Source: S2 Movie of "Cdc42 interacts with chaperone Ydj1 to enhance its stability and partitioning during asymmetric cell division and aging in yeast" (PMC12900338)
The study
The authors ask how levels of Cdc42, a small GTPase needed for cell polarity, are controlled in mother and daughter cells of Saccharomyces cerevisiae during division and aging, using live imaging and mutants.

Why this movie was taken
It follows cdc42-ritC-GFP cells, whose only copy of Cdc42 has its C-terminal CaaX motif replaced by the amphipathic tail of the mammalian Rit GTPase, to restrict the protein to the plasma membrane. Cells were seeded at low density in a glass-bottomed dish with synthetic medium at 25 °C and filmed on an inverted widefield microscope with a 60× objective. The frames are a single greyscale DIC (transmitted light) field; although the protein carries GFP, no fluorescence is shown. No wild-type panel is included. Images were taken every 25 min; the movie shows one every 50 min, 20 frames covering 15 h 50 min. No clock is printed. Scale bar 5 µm (lower left of first frame).

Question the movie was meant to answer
How do individual cells of this strain and their progeny grow, divide and fare over about 16 h?

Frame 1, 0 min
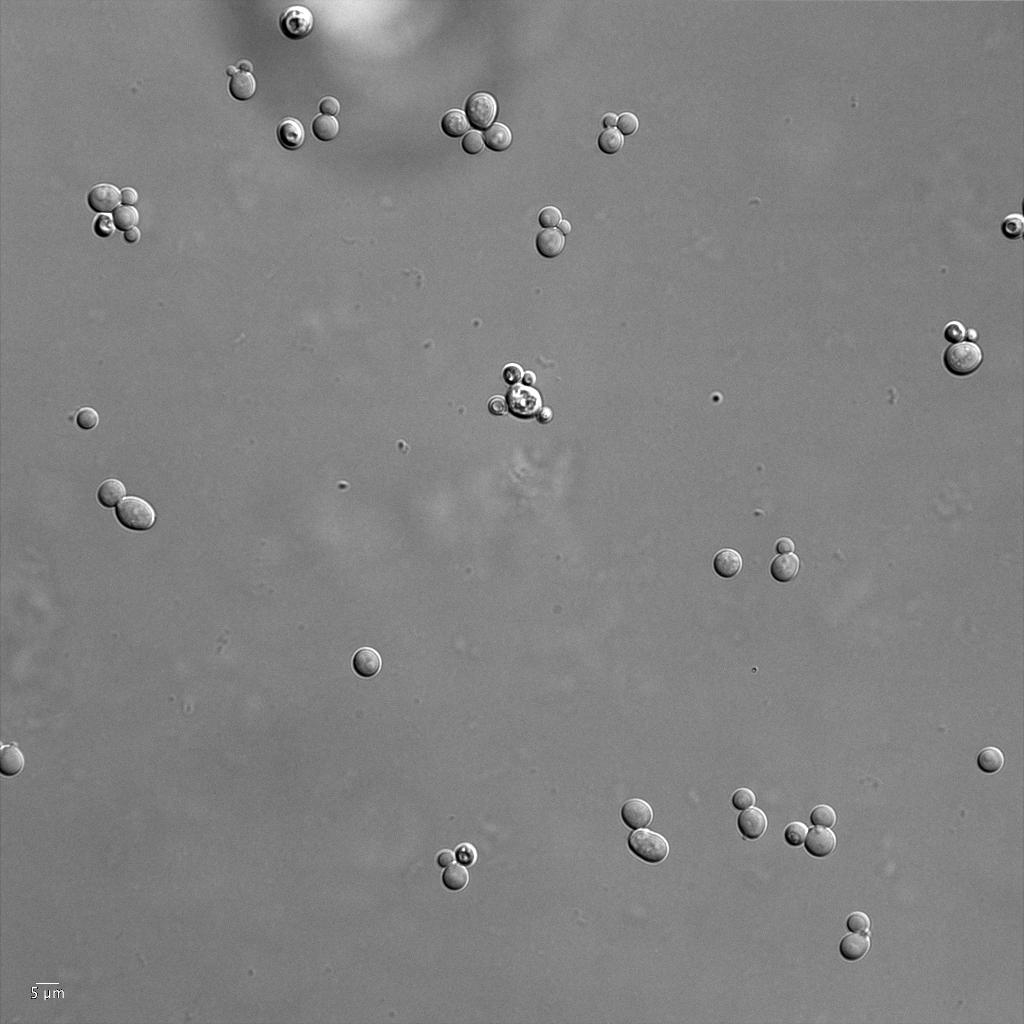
Each budding yeast cell here must choose one site on its cortex, build a bud there, divide, and then do it again. Cdc42 directs that choice: its GTP-bound form clusters at the plasma membrane and recruits effectors that organise actin, secretion and septins. Normally a prenylated CaaX tail anchors Cdc42, and GDI can extract it and return it to the cytosol. The Rit tail instead binds through amphipathic and charge interactions, so it should bypass GDI and keep Cdc42 off internal membranes. The movie tests whether lineages relying on this version keep growing, and whether mothers and daughters fare alike.

At the start, the strain can clearly polarise and bud. Smooth, rounded cells about 5–9 µm across carry small to large buds, alongside unbudded singles. One cell near the top bears two small bodies close together, either two buds or a bud beside an undetached daughter.

The population is already uneven. Several cells are shrunken, coarse and highly refractile, probably dead or dying. Some are small partners attached to smooth, larger cells, hinting at daughter loss, but the central cluster has a large granular cell ringed by small ones, so mothers fail too. DIC shows neither Cdc42 levels nor replicative age, and without wild type, the cause remains open.

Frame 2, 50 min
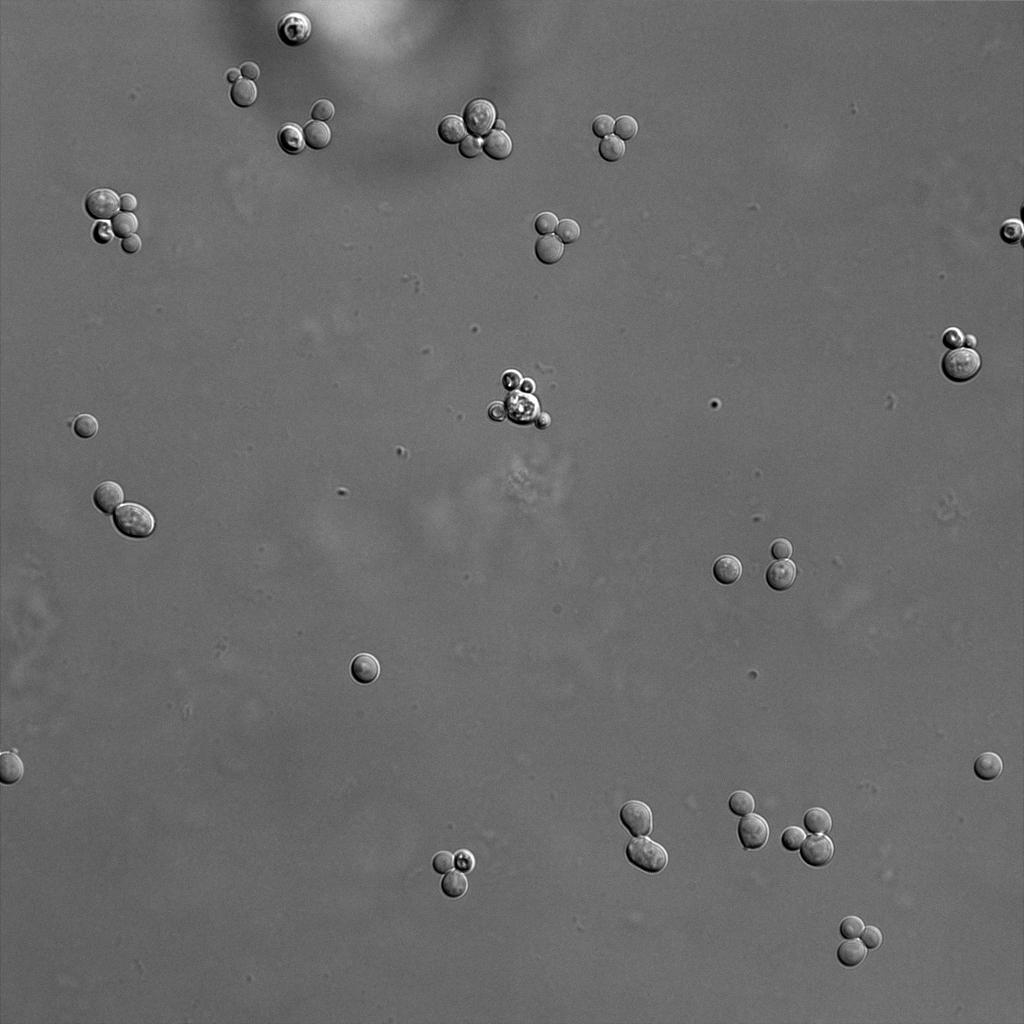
Several mothers are driving rapid bud growth, so the Rit-anchored Cdc42 supports polarised secretion here. In three trios, at upper centre, upper right and lower right, a small bud has swollen to nearly the size of its sibling, reaching roughly 4–5 µm in 50 min. The top cell that bore two small bodies enlarged both, one from about 3.5 to 4.4 µm and the other from about 2.5 to 3.1 µm, which favours two outgrowths active at once but sharing growth unequally. In earlier work, budding yeast with this Cdc42 often polarised to two or more sites and grew buds together (PMC4383620).

Other cells are lagging. The isolated singles remain unbudded, consistent with G1 delay, slow polarisation or quiescence. The small refractile bodies on the central cluster and on the large cell at the right stay the same size and texture, so they look arrested or dead already rather than newly deteriorating.

In the large lower pair, the rounder cell has become pear-shaped, tapering toward its partner. It has probably repolarised toward the old division site, which Cdc42 normally avoids; a mating-like projection is another possibility.

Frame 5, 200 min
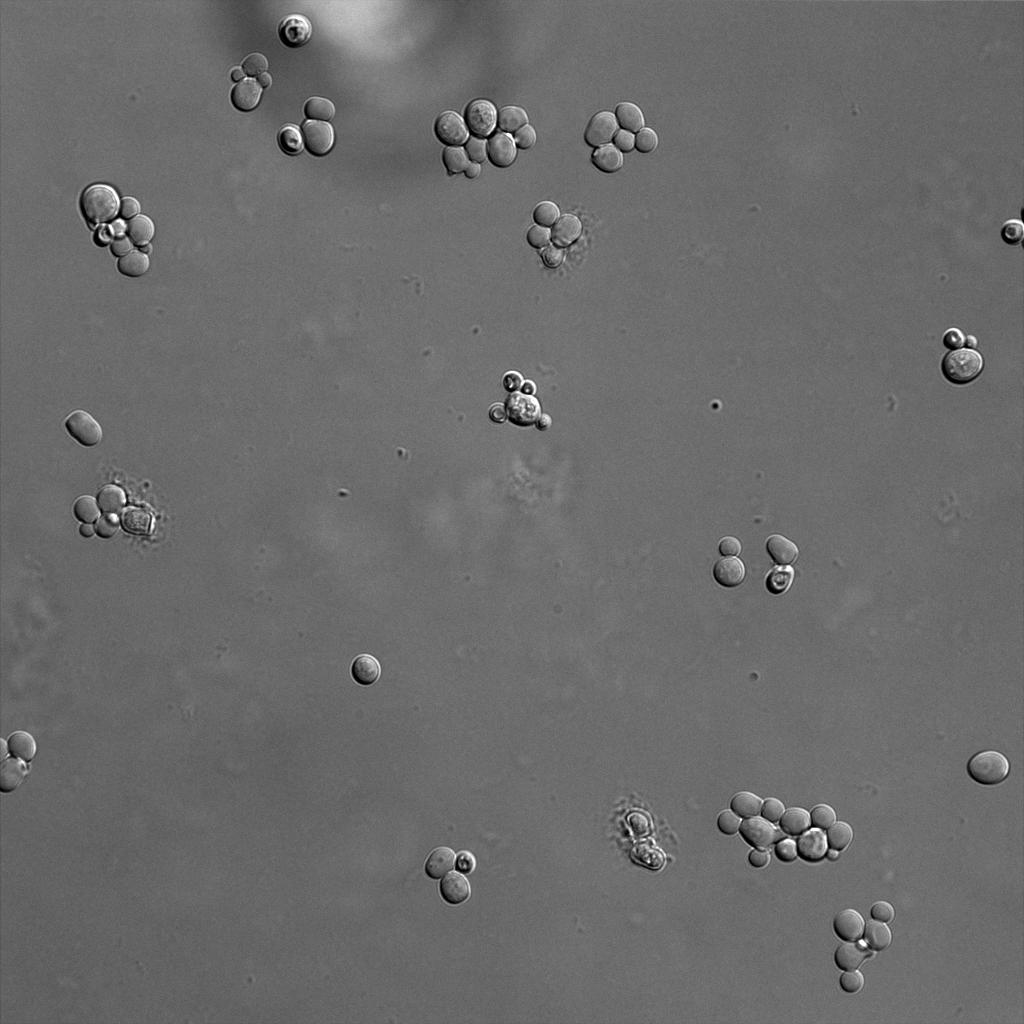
The population is now splitting between proliferation and abrupt death. By 100 min both cells of the large lower pair had burst, leaving ragged remnants in a halo of spilled contents. By 150 min the large mothers of the left pair and the upper-centre trio had done the same, while their smaller partners stayed smooth and added new buds. Another mother shrank and turned refractile without spilling debris, yet its attached bud or daughter kept enlarging. Death here strikes large cells, often mothers. Misdirected growth may have weakened the pear-shaped cell's wall, but the left mother burst as a smooth oval, and wild type is missing.

The lower-right groups budded repeatedly and two merged into one cluster, so this Cdc42 can sustain cycling, though not always from a single site. By 100 min one small cell there apparently carried two tiny buds, both well grown by 150 min, and its mother put out a small bud and a pointed horn together.

Of the singles, one budded by 100 min; its bud reached about 4 µm by 150 min, then slowed. Two swelled into unbudded ovals, which argues against quiescence in them and suggests broad, poorly focused growth. One remains unchanged, as do the granular central cell and its small partners, probably already dead.

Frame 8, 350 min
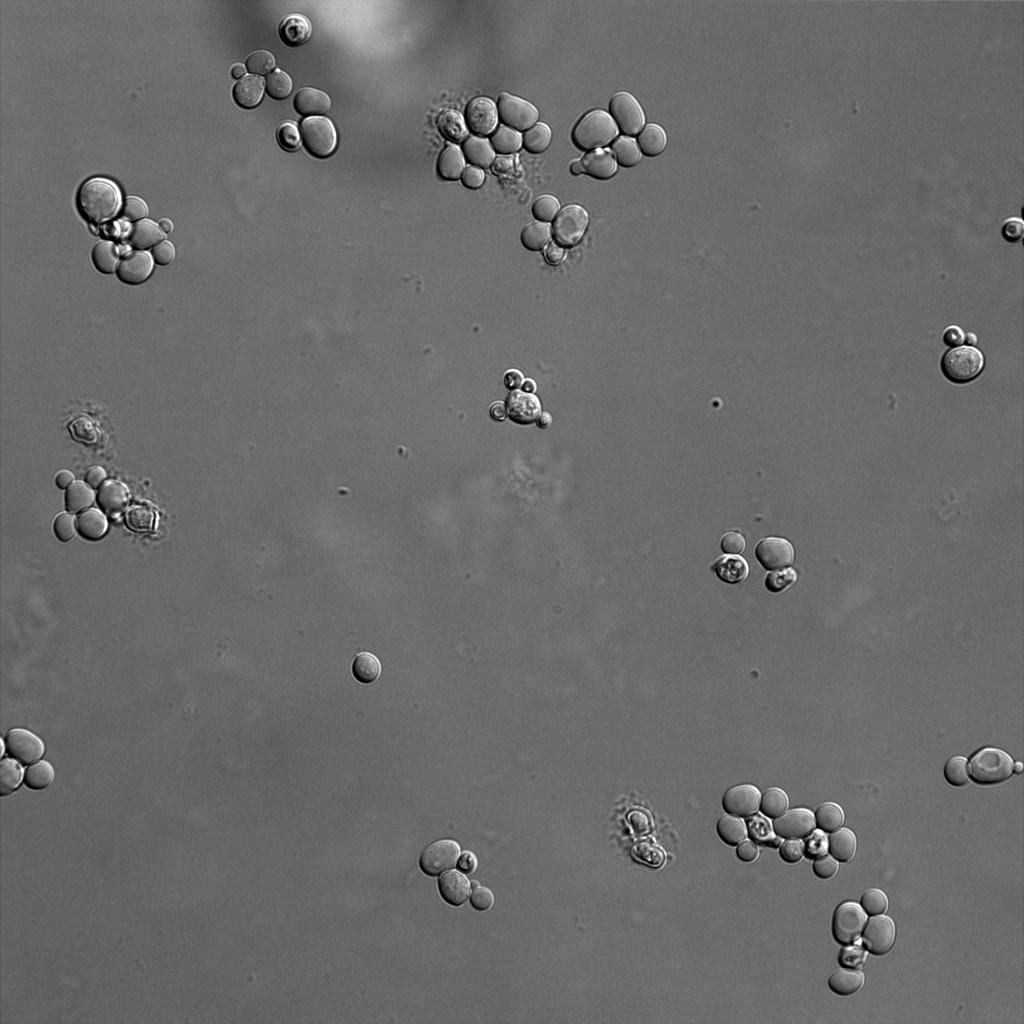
Growth and death now run side by side within the same lineages, so this Cdc42 supports budding but does not keep cells reliably alive. In the top-centre cluster, one large cell burst by 300 min. A neighbour developed a pointed tip by 250 min, then burst by 350 min, supporting a link between wall failure and local outgrowth without proving it.

The two swollen ovals diverged: the left one burst without a visible bud, while the right one had small swellings at both ends by 300 min, of which only one enlarged quickly. It probably established two growth sites, one of which stalled. Its poor focus was therefore a delay, not a permanent inability to polarise.

In the lower-right groups, three inner mothers collapsed and turned refractile without obvious spillage, two of them after growing a pointed horn, so misdirected outgrowth can also precede collapse rather than rupture. Peripheral progeny there grew and budded. The late-budding single also collapsed by 350 min, while its bud, now about 5 µm, stayed smooth. Losing a mother therefore does not doom attached offspring. The upper-left giant keeps swelling unbudded as its neighbours bud, suggesting growth uncoupled from budding.

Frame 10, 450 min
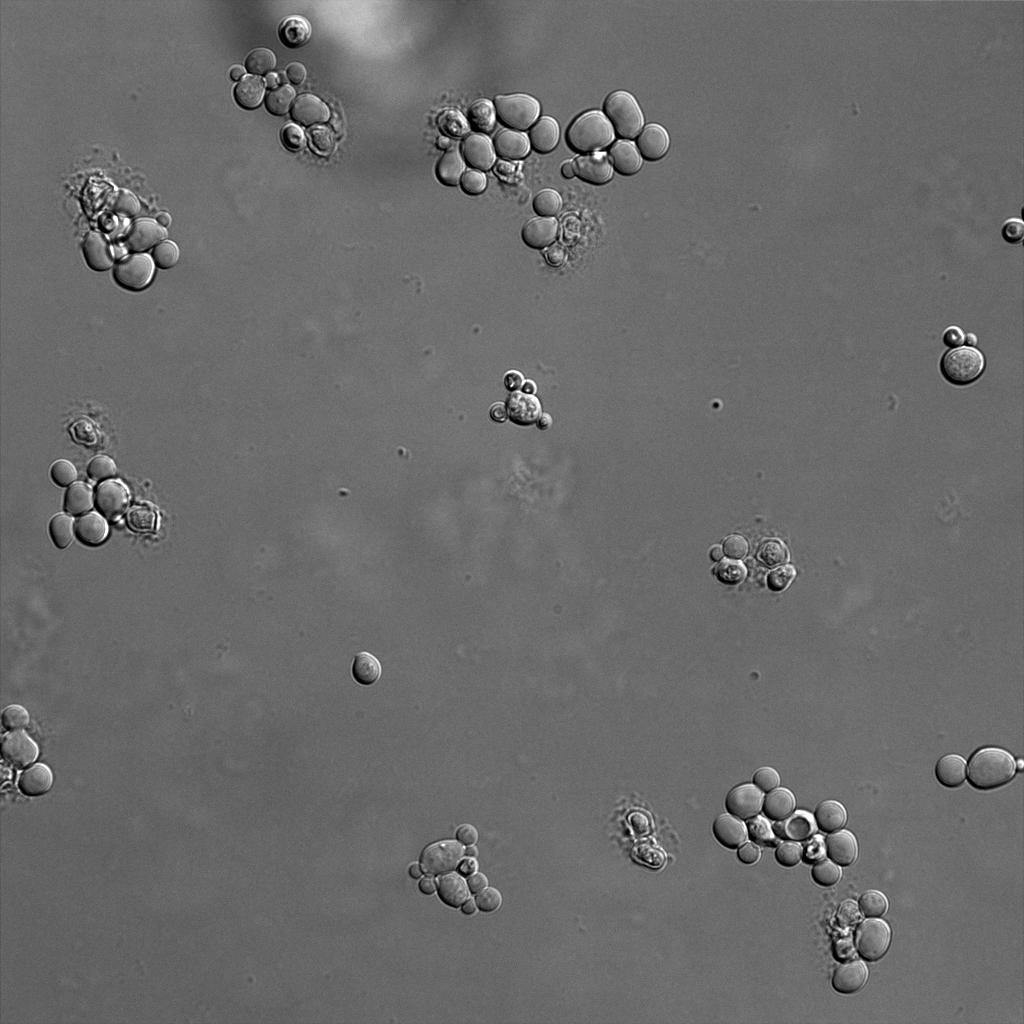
Lysis is now overtaking the large cells, while smaller progeny keep budding. The large members of the top-left doublet and the upper-centre group burst by 400 min. The upper-left giant, about 10 µm across by 400 min, the swollen daughter beside the collapsed right-centre mother, and a lower-right mother followed by 450 min. That lower-right mother had put out a tiny bud just beforehand, but the giant swelled and burst without a clear one. Misdirected outgrowth therefore can't explain every rupture; excess size and wall strain may be enough. Two other cells, in the top-centre and lower-right clusters, collapsed and turned refractile with no obvious spillage.

The daughter orphaned when the late-budding single collapsed does the opposite: it has made a bud of its own by 450 min, so she can polarise without a living mother. The bottom-centre pair also proliferates. One cell sharpened to a tip by 400 min, and by 450 min several small buds ring both cells, more than one normal cycle each should yield. Probably several Cdc42 sites are active at once, though overlapping progeny could mislead.

The upper-right cells mostly enlarge without new buds, so growth there is again outpacing budding. The long-unchanged single now shows a slight point, hinting that it is alive and polarising.

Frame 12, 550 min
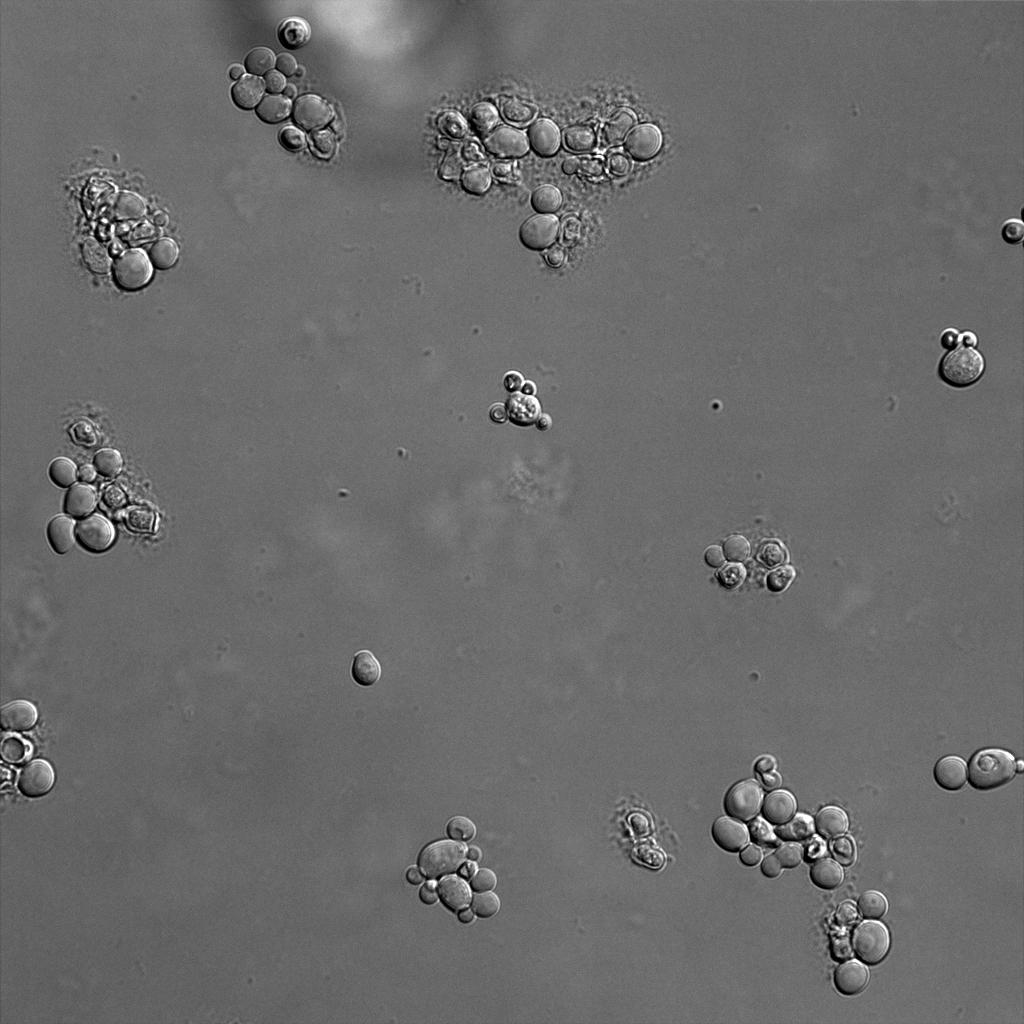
Death is now sweeping through groups of enlarged sister cells. In the upper-right cluster, which had been growing without budding, one cell burst by 500 min and three more by 550, leaving one large cell and a small bud. This fits growth outrunning budding until the wall or membrane fails. The near-synchrony probably reflects shared lineage and size, though harm from neighbours' released contents is possible. The pointed top-centre cell burst by 500 min, again linking local outgrowth to rupture; further losses there and in the upper-left cluster included cells without an obvious tip.

The large cell at the right edge instead turned refractile and drew in slightly at 500 min, then was smooth-edged and full-sized again by 550 with a rounded internal body. This was a reversible change, probably of its vacuole or water content, so a refractile look at one time point is not proof of death. A small peripheral cell in the lower-right group shrank by 550 min, so smallness isn't full protection.

The bottom-centre pair survives, but its right-hand buds enlarge while the left-hand ones barely grow, consistent with sites competing unequally. The single's point is broadening into a blunt outgrowth, still without a separate bud.

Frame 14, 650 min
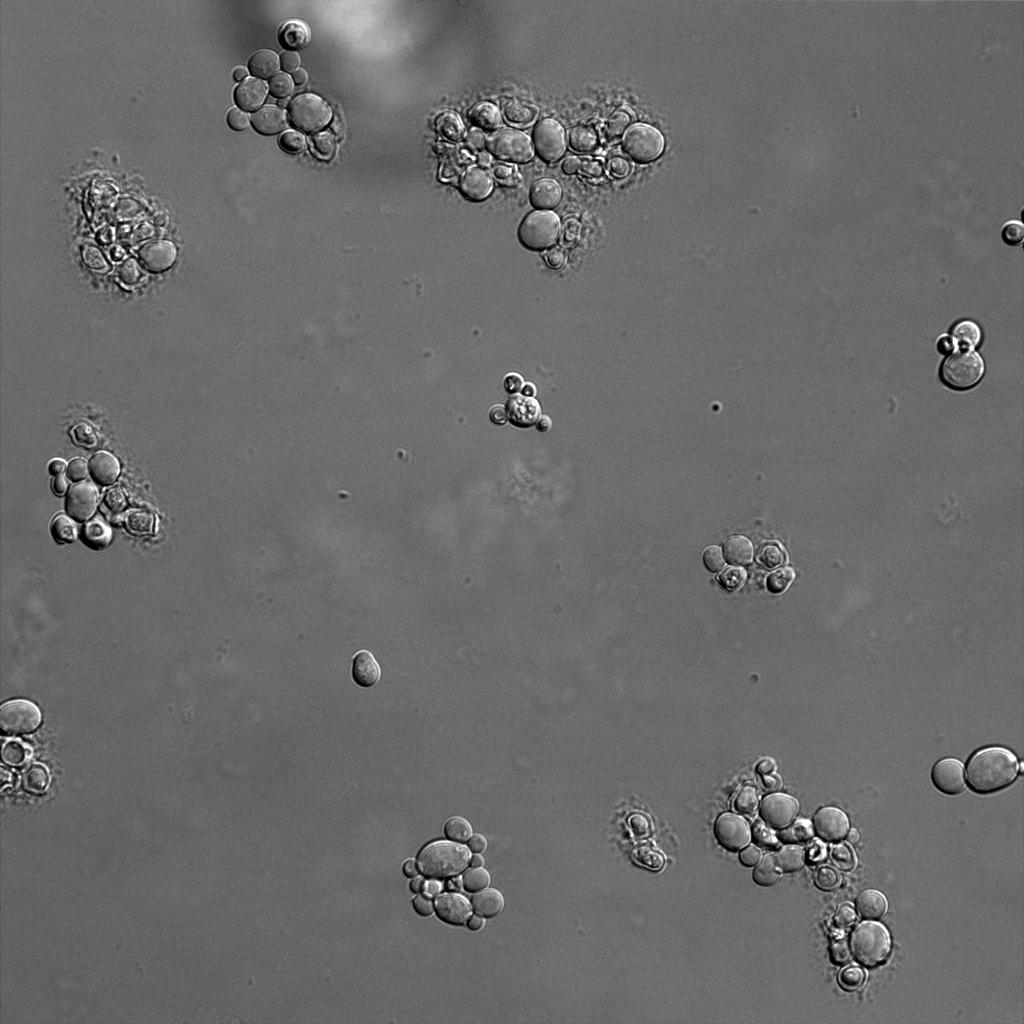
Large cells keep lysing, while a collapsed appearance proves lasting in some cells and passing in others. Big unbudded cells in the upper-left and lower-left-edge groups burst by 600 min. Two more in the lower-right cluster were smooth at 600 and ragged at 650, so lysis takes less than one 50 min interval. At mid-left, two sister-sized cells and a smaller neighbour instead shrank and turned refractile by 600 and stayed so, again without obvious spillage; other neighbours enlarged.

The single filled with refractile rounded bodies and shrank slightly at 600, yet was smooth again by 650, and the right-edge cell is now turgid and larger. Such passing changes are probably vacuolar or osmotic.

The large right-hand mother grew a new bud to over half her diameter beside two small, apparently dead bodies. She can therefore repolarise after producing failed progeny. A daughter of the bottom-centre pair and cells at top left also added buds, while the top-centre survivors mainly swelled. The single has become about a sixth longer than at the start with no gain in width, so its growth is polarised although no separate bud has formed.

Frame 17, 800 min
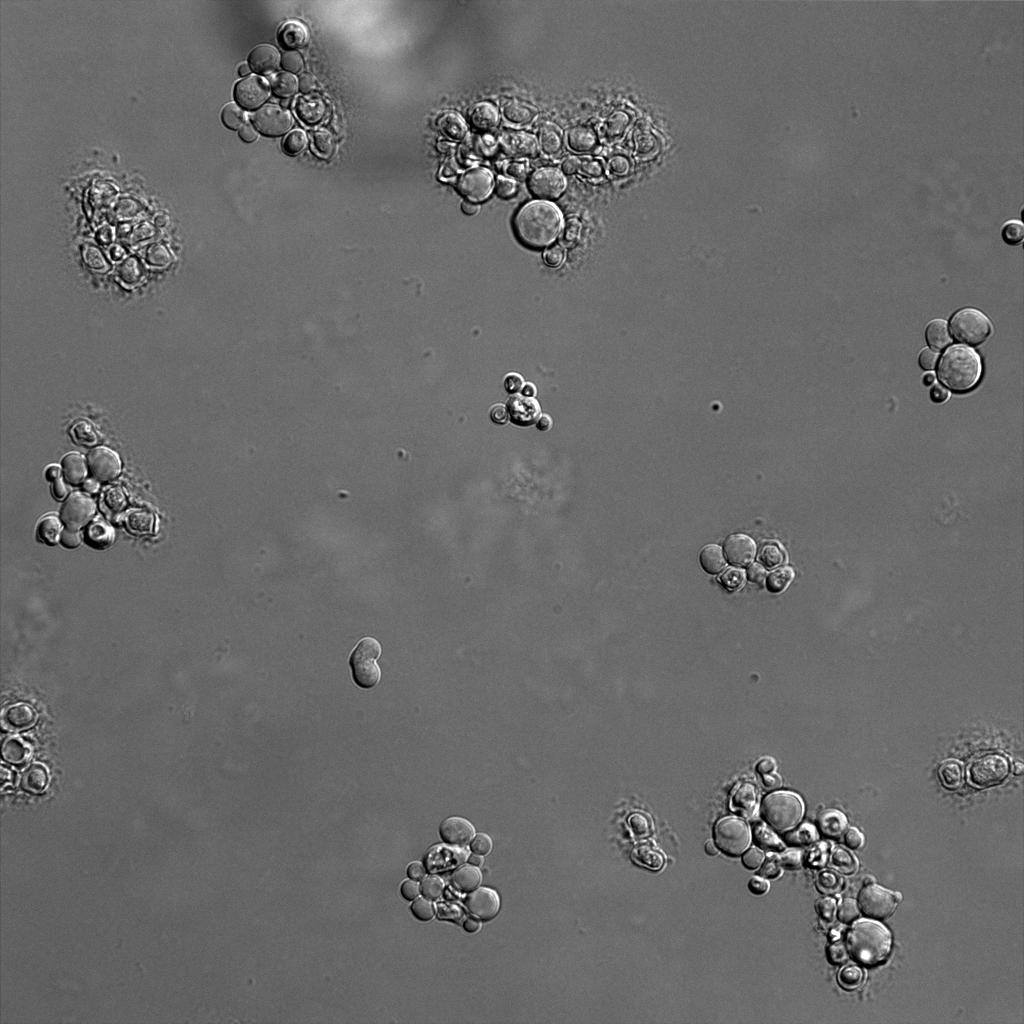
Death is now removing the largest mothers even where they had budded prolifically, while small progeny outlive them. In the bottom-centre pair, the upper mother turned refractile by 700 min and the lower followed by 800, with no obvious spillage; most surrounding daughters stayed smooth. Multiple buds therefore didn't guarantee the mother's survival.

Elsewhere, lysis took the last large smooth cell in the lower-left-edge group by 700, then by 750 the last in the upper-left cluster, the large top-left cell and the last survivor of the upper-right cluster. At the right edge the daughter burst by 700 and her mother by 750, so that cell's earlier recovery had only gained it time.

The long-unchanged single finally turned its point into a broad-necked lobe by 750, nearly mother-sized by 800. It was viable but slow to polarise; the wide neck may reflect poor focusing of Cdc42 or septins. The large right-hand mother's daughter reached almost her size, and two smaller smooth bodies arose beside them, so budding continues there. A lower-right cell now bears two small protrusions on different sides, suggesting two growth sites active at once.

